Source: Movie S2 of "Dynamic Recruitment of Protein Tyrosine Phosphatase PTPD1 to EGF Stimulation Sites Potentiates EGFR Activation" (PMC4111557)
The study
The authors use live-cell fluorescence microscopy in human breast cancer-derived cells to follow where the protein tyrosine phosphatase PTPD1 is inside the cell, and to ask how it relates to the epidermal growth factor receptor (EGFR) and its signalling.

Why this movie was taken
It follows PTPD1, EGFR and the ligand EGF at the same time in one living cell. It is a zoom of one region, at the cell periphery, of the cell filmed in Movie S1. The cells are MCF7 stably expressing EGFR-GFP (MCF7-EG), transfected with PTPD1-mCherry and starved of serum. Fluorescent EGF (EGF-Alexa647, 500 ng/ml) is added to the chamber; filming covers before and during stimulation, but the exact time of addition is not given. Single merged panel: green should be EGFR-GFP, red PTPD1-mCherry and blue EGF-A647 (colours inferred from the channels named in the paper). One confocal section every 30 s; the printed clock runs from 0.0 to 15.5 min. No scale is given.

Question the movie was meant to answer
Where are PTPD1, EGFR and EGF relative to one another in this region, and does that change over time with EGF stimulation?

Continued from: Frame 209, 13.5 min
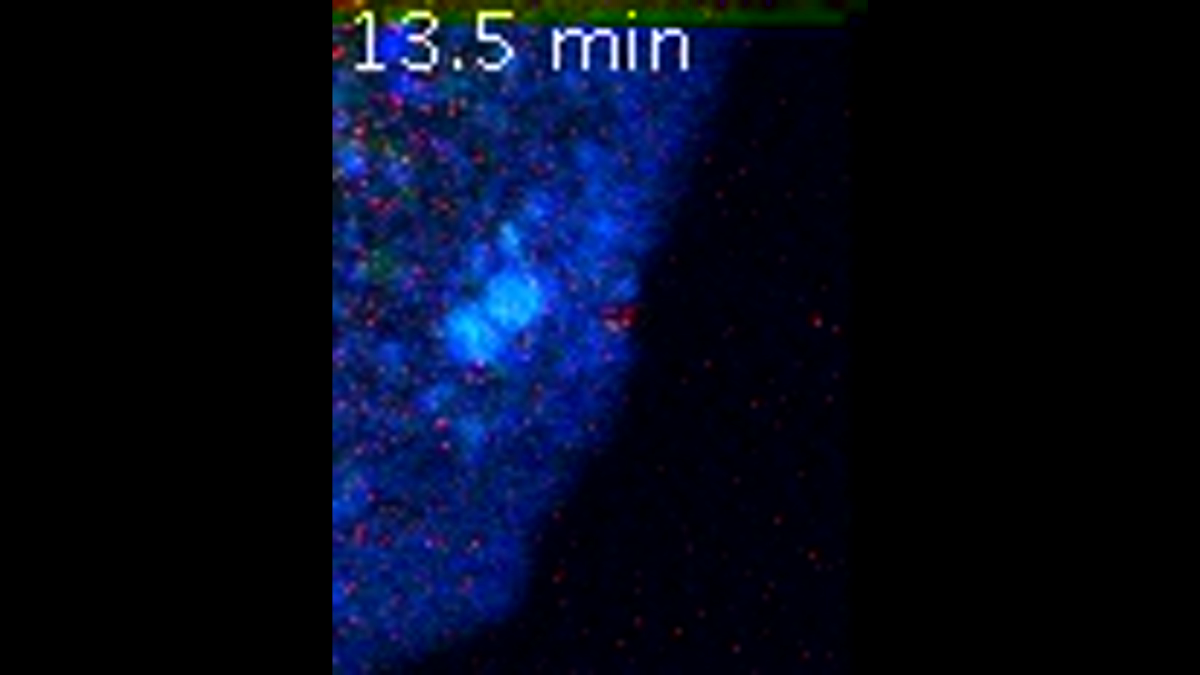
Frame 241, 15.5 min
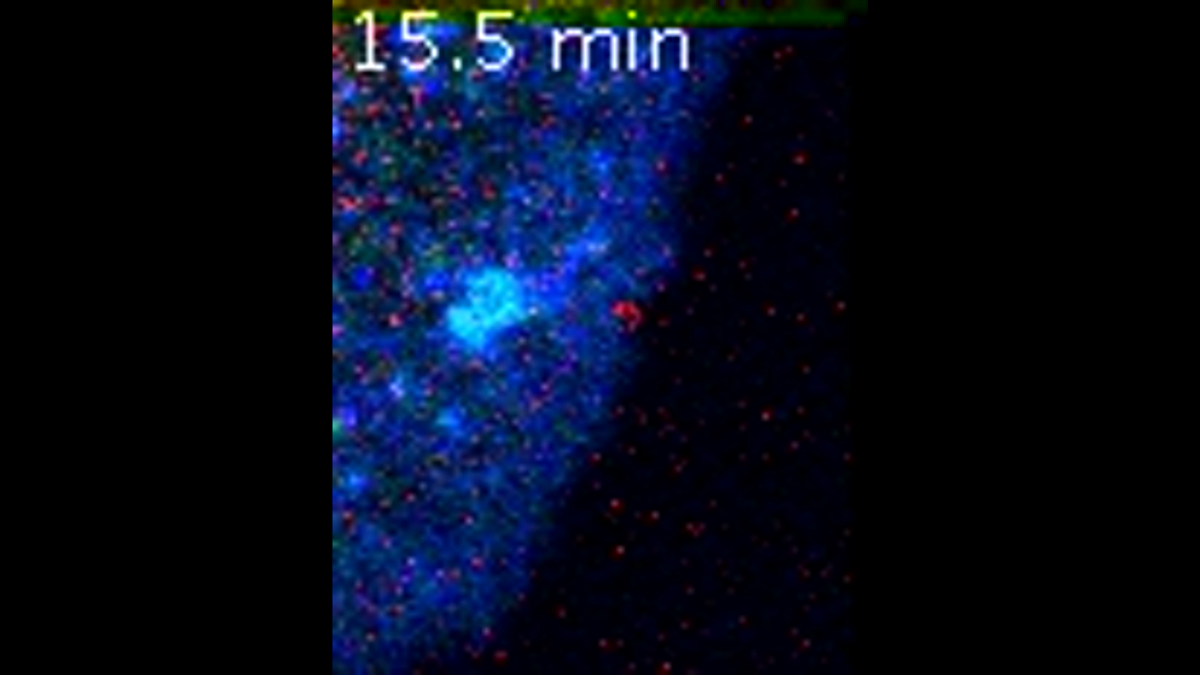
The cell keeps EGF and EGFR together in the ruffle-derived compartment while PTPD1 stays apart at the margin. The two rounded bodies press together into a notched mass by 14.5 min, look like one large sphere with a smaller partner at 15.0 min, and are compact again at 15.5 min. Clustering, tethering or early fusion of macropinosomes could explain this, but one section cannot show fusion or closure from the surface.

EGFR signal in these bodies recovers relative to EGF by 14.5 to 15.0 min, as it does in the other cells of the wider field, so receptor and ligand show no local parting here. The mass continues to shrink slowly, and PTPD1 within it remains close to the cytoplasmic level.

The PTPD1 focus persists, becoming a small hook-shaped cluster by 15.5 min, still poor in EGFR and EGF. The margin bulges outward just above it, consistent with a local anchor, perhaps an adhesion. Specks beyond the cell increase too, so scattered cytoplasmic PTPD1 specks are unreliable. Overall, PTPD1 met ligand-bound EGFR only transiently at the ruffling membrane and did not visibly accompany it inward.

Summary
EGFR at the plasma membrane captures EGF, while PTPD1, a cytosolic phosphatase with a FERM domain, can gather beside the membrane. From 0.0 to 5.5 min, with no EGF evident, the cell ruffled; EGFR and PTPD1 shared transient folds that shifted or faded, and a dimming of all cells at 4.0 min was a focal shift. PTPD1 gathered on the upper margin by 5.5 min. EGF-A647 appeared in the medium and along the border at 6.0 min and strengthened on EGFR-rich membrane, where PTPD1 stayed as a thin line until it surged at 7.5 min, outpacing EGFR. By 8.5 min all three occupied a broad ruffle, with PTPD1 unevenly distributed. The cell compacted this ruffle by 9.5 min; PTPD1 largely left by 10.0 min and was near the cytoplasmic level by 10.5 min. EGFR and EGF stayed together, moved inward and formed vacuole-like bodies from 12.0 to 15.5 min, probably macropinosomes, although closure from the surface is unproven. EGF- and EGFR-bearing dots also became conspicuous through the cell body without visible PTPD1. One PTPD1 focus stayed at the margin throughout, poor in receptor and ligand.

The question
The movie answers partly. EGFR and PTPD1 already overlap strongly in a fold at 0.0 min, before visible EGF. After EGF binds, all three overlap along the membrane, most clearly at 7.5 min, and in the ruffle at 8.5 min. By 10.5 min EGFR and EGF remain together and move inward, without visible PTPD1 enrichment, through 15.5 min. The association is therefore dynamic and transient at the ruffling membrane. Whether EGF causes it is unclear: the surge follows ligand arrival, between 5.5 and 6.0 min, by about 1.5 min, but ruffling, overlap and an equal PTPD1-to-EGFR ratio all precede ligand. In the wider field a cell with almost no PTPD1-mCherry also ruffles and forms EGF-lined rings, so neither needs the transfected phosphatase. Overlap does not show binding or phosphatase action, and this is one region of one cell.

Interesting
First, a PTPD1 focus persists at the mid-edge while the border and ruffle move around it, visible from 0.5 to 15.5 min and nearly fixed. It could be an adhesion, a cortical actin anchor or an aggregate; I am confident it persists, but unsure of its identity. Imaging with paxillin and actin markers in TIRF, plus FERM-domain mutants, would test this.

Second, PTPD1 leaves the compacting ruffle between 9.5 and 10.5 min while EGFR and EGF stay. It may bind ruffle actin or a short-lived lipid, rather than receptor; its FERM domain binds phosphoinositides in vitro (PMC10901363). My confidence in the departure is high, because PTPD1 elsewhere stayed steady, but low in the cause. Co-imaging actin and phosphoinositide probes in fast z-stacks, with Rac or PI3K inhibition, would separate these.

Third, the ruffle-derived mass forms EGF- and EGFR-lined rings, as at 11.5 to 12.0 min, suggesting macropinocytic receptor uptake. My confidence is moderate to low. Fluorescent dextran, an acid wash of surface EGF and EIPA treatment would test closure and route.

